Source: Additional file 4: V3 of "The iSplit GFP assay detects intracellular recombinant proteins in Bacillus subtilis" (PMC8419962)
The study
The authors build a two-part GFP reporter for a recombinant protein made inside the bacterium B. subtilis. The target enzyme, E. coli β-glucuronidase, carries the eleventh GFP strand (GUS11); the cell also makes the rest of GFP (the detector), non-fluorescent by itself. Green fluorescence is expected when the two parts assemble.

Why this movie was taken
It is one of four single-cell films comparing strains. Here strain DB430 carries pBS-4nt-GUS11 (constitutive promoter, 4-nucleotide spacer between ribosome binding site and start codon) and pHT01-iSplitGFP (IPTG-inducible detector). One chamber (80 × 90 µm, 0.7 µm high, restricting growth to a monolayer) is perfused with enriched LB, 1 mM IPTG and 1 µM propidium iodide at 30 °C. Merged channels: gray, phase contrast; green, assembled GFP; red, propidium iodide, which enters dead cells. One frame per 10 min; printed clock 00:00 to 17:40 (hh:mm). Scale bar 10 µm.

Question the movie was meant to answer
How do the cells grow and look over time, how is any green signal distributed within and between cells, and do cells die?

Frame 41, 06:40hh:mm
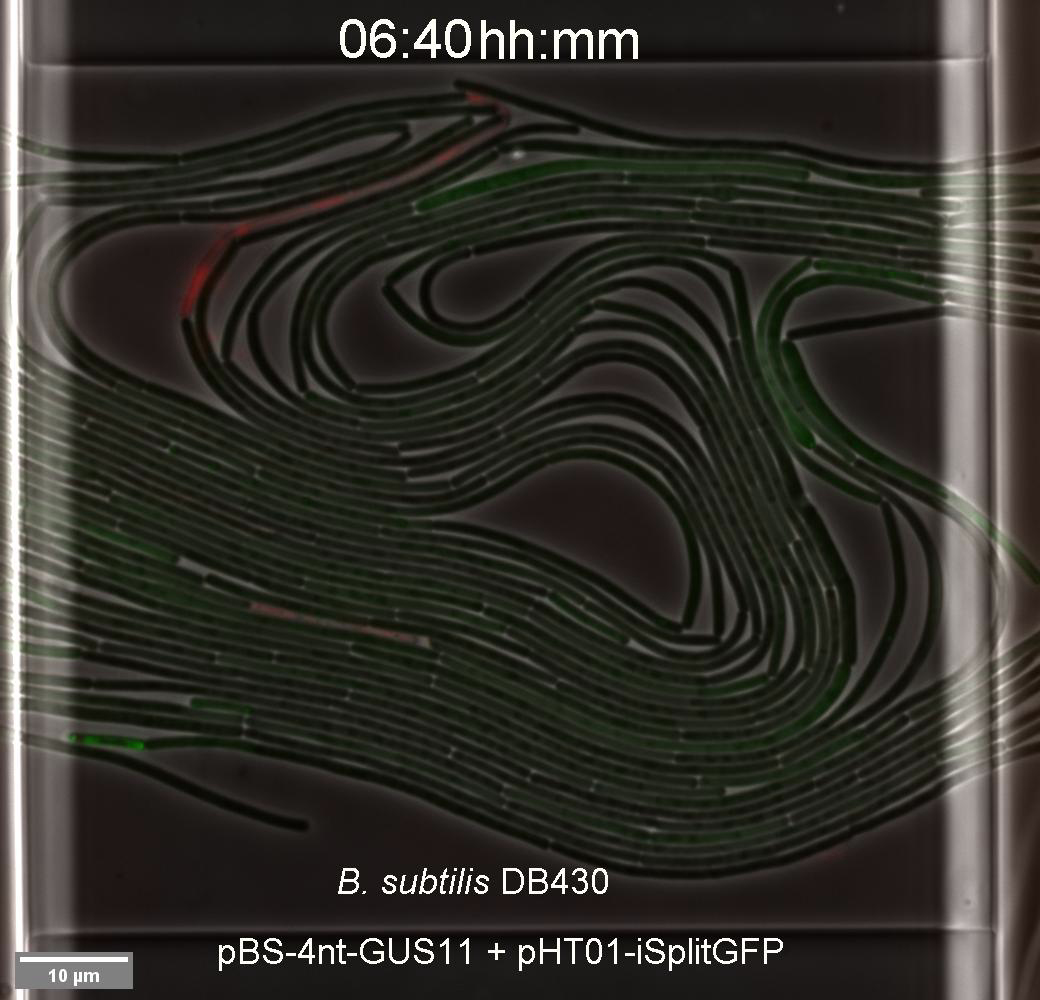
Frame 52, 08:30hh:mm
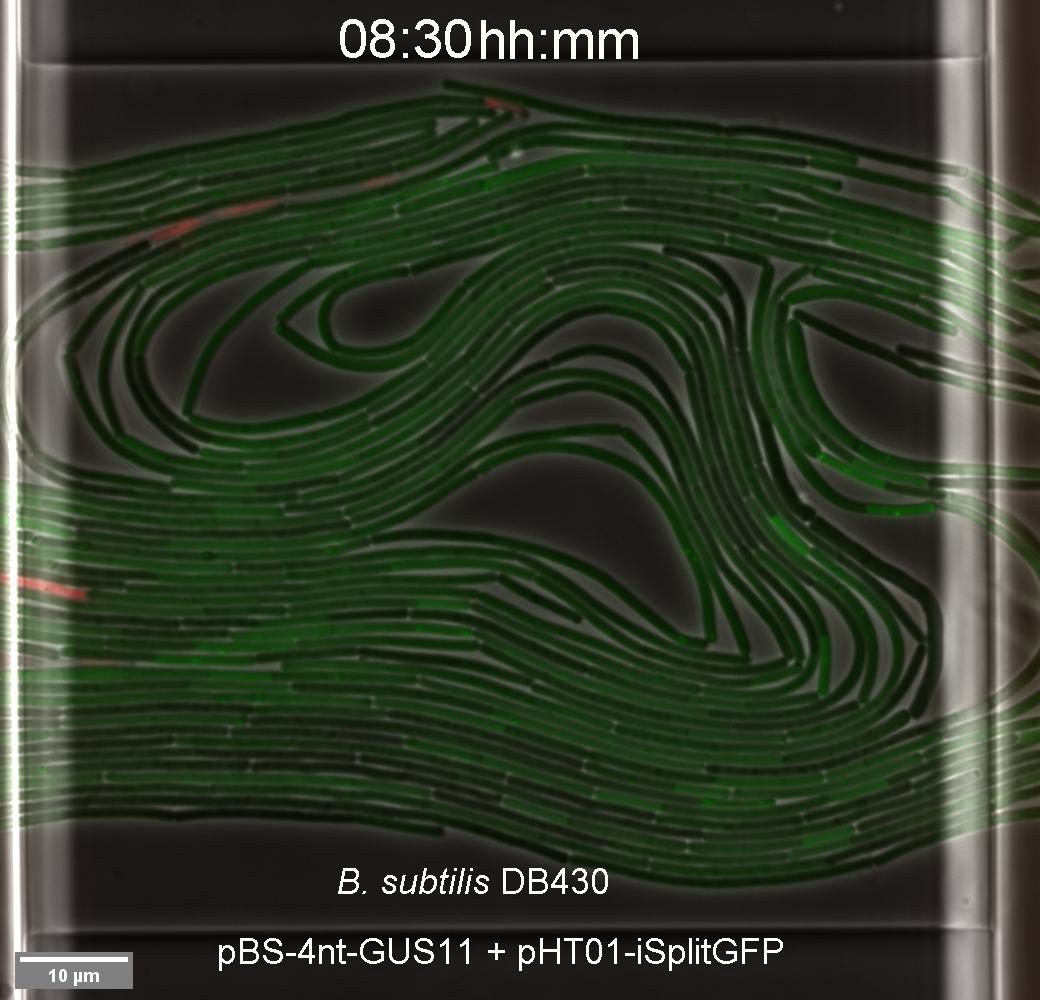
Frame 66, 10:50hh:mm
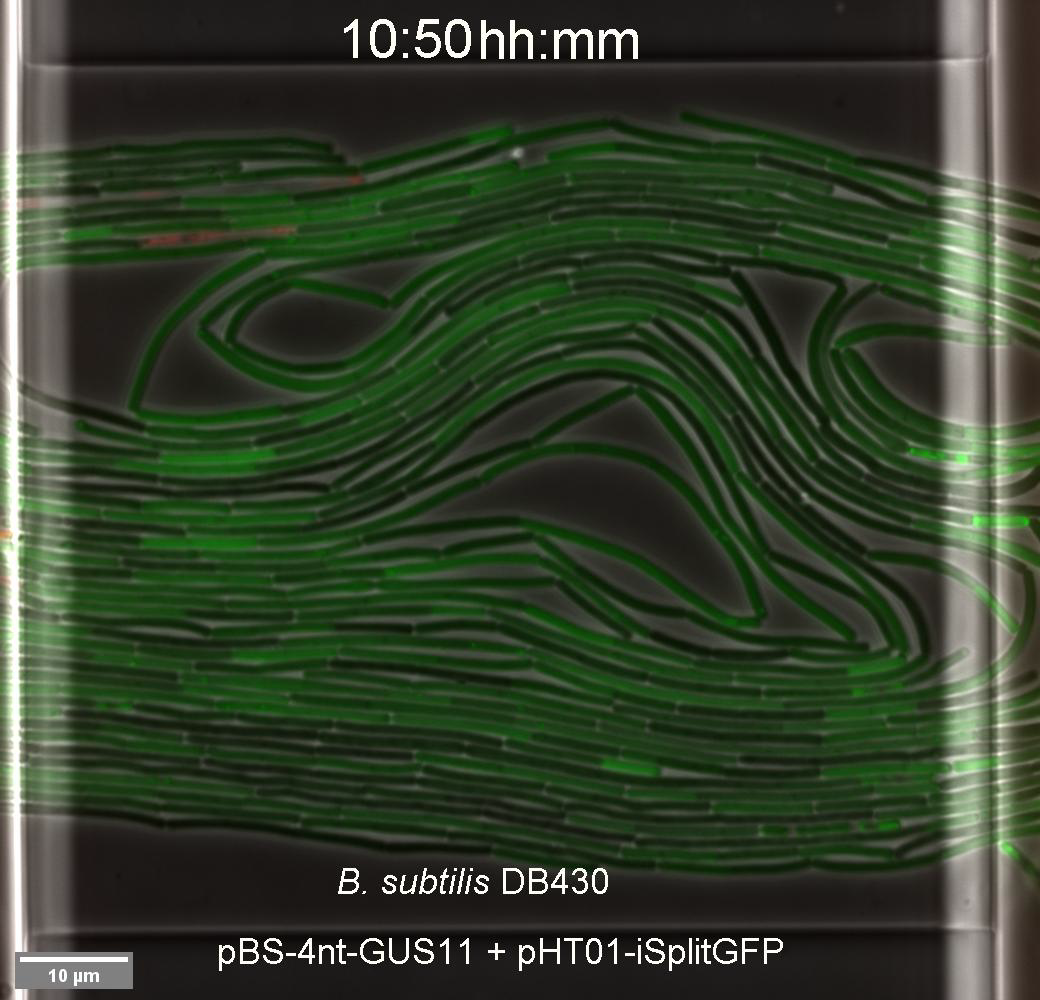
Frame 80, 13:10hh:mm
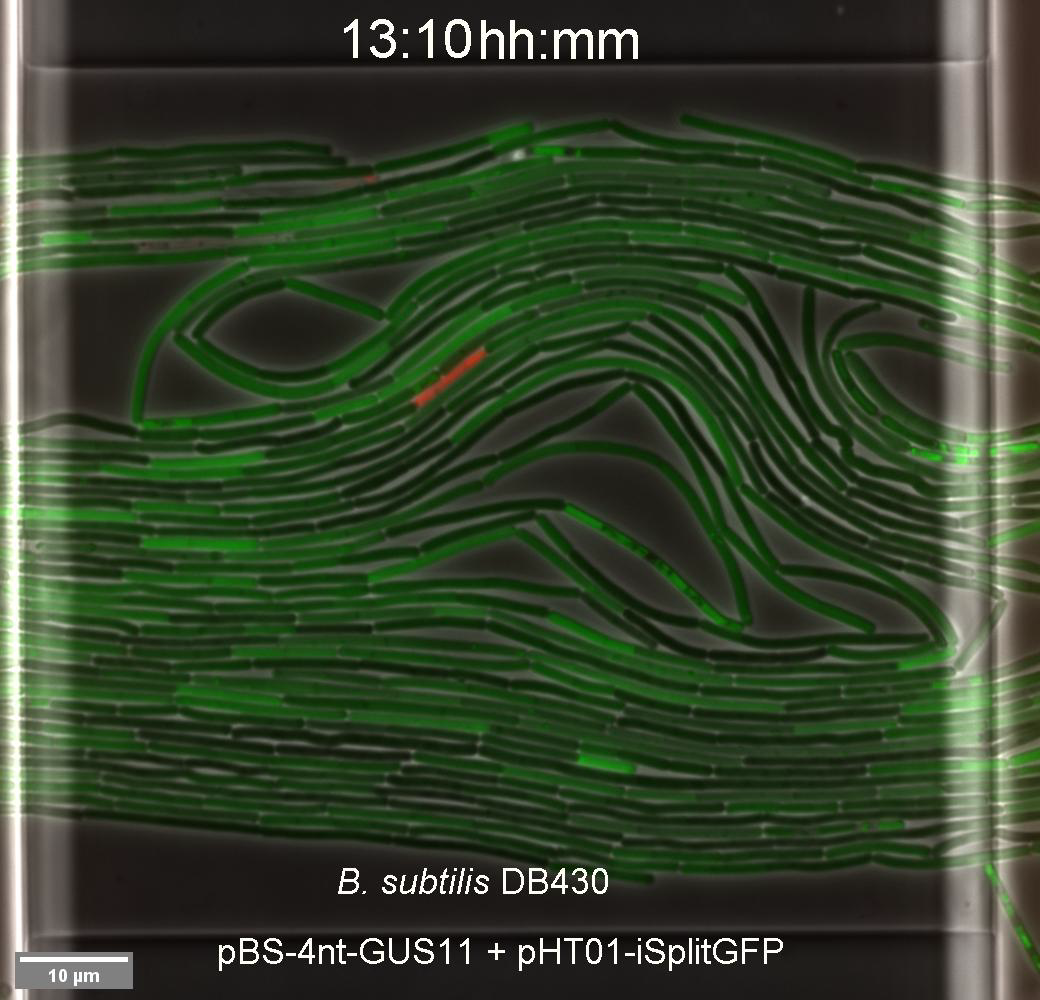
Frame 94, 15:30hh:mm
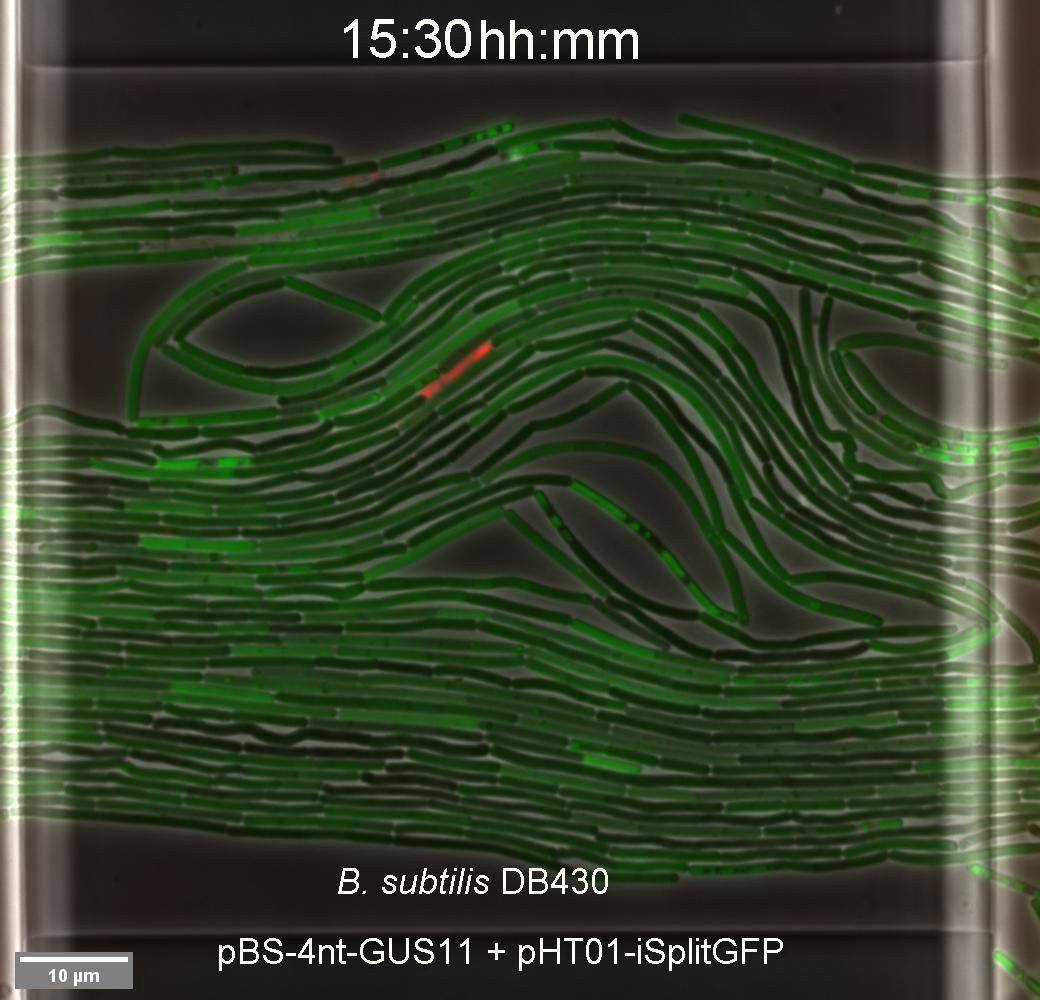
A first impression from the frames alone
Assembled GFP switches abruptly and lastingly from smooth to clumped in individual living-looking cells. Seen: cells with smooth GFP become divided into bright blocks and dark intervals, in the best cases between two frames (10 min). They keep the pattern for hours, without propidium iodide uptake or an obvious gain in GFP. Switches are scattered in time from 05:30 to about 17:00. Known: overproduced foreign proteins can aggregate, and GFP strand 11 can stay accessible on an aggregate. Inference: a threshold event redistributes existing GUS11-GFP (aggregation, phase separation or collapse of the cytoplasm) rather than slow growth of an inclusion body. The background predicts a solubility readout, not an all-or-none intracellular transition.

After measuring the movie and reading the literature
Smooth protein signal suddenly breaks into blocks
In five followed bacteria making a tagged foreign enzyme, the smooth green signal broke into lasting blocks over roughly 10 to 60 minutes, and all five became somewhat smaller around that time, although the second strain did not show the shrinkage consistently and the cause is untested.

What could not be tested comes first. These films carry no measure of membrane potential, energy or turgor, and there is no strain with the detector but without GUS11. The cause of what follows is therefore open.

Cells making the tagged enzyme normally hold their green signal evenly. In 5 of 5 switches followed in this film, it breaks into bright blocks and dark intervals that last. In two, the change starts clearly between consecutive frames: the central chain's unevenness rises from 0.05 to 0.17 at frame 77, and the lower-margin cell nearly doubles its peak brightness at frame 35. Three take about 30-60 minutes, so "abrupt" does not fit all. Total signal stays within about 8% in 3 of 3 integrated cells: protein is moved, not newly made.

"Living-looking" is doubtful. All five cells became smaller around the switch: the middle cell from 111 to 95 pixels and the lower-bundle cell from 105 to about 92, against 116 to 112 in an equally bright cell that stayed smooth. The lower-margin cell lost 12-18% but recovered to about 7% below, and its width did not change. The chain thinned by 7%, no larger than the drift of one neighbour, though its ends also drew in. It was the lower-margin cell, the only one still growing, in which growth and signal gain stopped.

The higher-producing strain shows the clumping more often, but not the shrinkage reliably: 1 of 3 cells sized. One of those that kept its length formed blocks slowly from end spots. One cell there turned patchy as propidium iodide entered; its neighbour clumped first and stayed dye-free. In the present film, 4 of 4 measured switchers stayed at background dye, and one cell died without clumping. Clumping is thus neither the same as death nor shown to be harmless.

Brighter sfGFP cells had no gaps in 12 of 12 sampled frames, which argues against simple exclusion from DNA or plasmolysis. Whether GUS11 or the detector clumps is open.

The paper already reports the spots and suggests GUS11 aggregates without loss of viability; its Fig. 6 shows late stills. Timing, conserved total signal and size change are absent from the passages read. Aggregation on energy loss and in stationary phase is known in E. coli. I judge this a new case of a known kind, with a physiological upset the slightly favoured but unproven trigger.

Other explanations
(a) Spontaneous aggregation or phase separation in an otherwise healthy cell (first reader's view), about 30%. For: PI-negative in 4 of 4 V3 switchers; 2 of 3 V4 cells without measured shrinkage; the lower-margin cell partly recovers length. Against: size loss in 5 of 5 V3 switches. Shrinkage could also be a consequence of aggregation.
(b) Growth of inclusion bodies from pre-existing foci (close to the paper), about 15%. For: end foci from f27 in the lower-margin cell and a V4 cell whose end foci grow over 80 min. Against: constant integrated GFP and one-interval onset in 2 of 5.
(c) Plasmolysis or DNA condensation excluding soluble protein, about 8%. Against: no gaps in sfGFP movie; PI and GFP not clearly anticorrelated (r = 0.01, -0.10, 1 cell).
(d) Focus, splicing or compression, under 2%: neighbours unchanged in the same frames and events at different times.
Death as such is not sufficient: one V3 cell became PI-positive at f78-82 without visible clumps, and PI-positive sfGFP cells look uniform. The sfGFP control lacks both GUS11 and GFP1-10, so the detector could be the clumping part.

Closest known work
Nearest opened: PMC8419962 (source; opened): same cells and spots, aggregates suggested. What is left as new: the single-cell timing, near-constant total GFP and the size drop in V3.
PMC11575346 (opened, passages): E. coli toxin TisB depolarizes, depletes ATP about 32-fold and makes IbpA-msfGFP punctate. Same: physiological collapse linked to aggregation. Differs: induced toxin, population samples, no single-cell switch.
PMC2957392 (opened, passages): overproduced PdhS-mCherry in E. coli goes from diffuse to mostly polar foci in stationary phase, over hours, reversible within 10 min in rich medium. Here blocks are several per cell and lasting.
Openings only: PMC8406143 (gradual starvation aggregation in E. coli), PMC13559789 (review, aggregation as bistable switch), PMC10128139 (early inclusion bodies).

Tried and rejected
Results against my reading: lower-margin cell keeps its phase width and regains about half of its lost length; phase-width neighbours in the chain test scatter -3% to +7%; middle cell had already stopped growing (109-114 px, f76-86) and so had the lower-bundle cell; V4 sizes mixed; one V3 death without clumping; no PI/GFP anticorrelation. 
Rejected measurements: automatic tracking in a check for the lower-margin cell and edges running into green neighbours (replaced by); fixed threshold 12 in a check, which merged with the background glow after f35; a check's PI-pixel column, which drifts. The long V4 cell (f69-70) leaves the crop and was not sized. A full count of PI-positive and PI-negative clumped cells was viewed but not tallied.

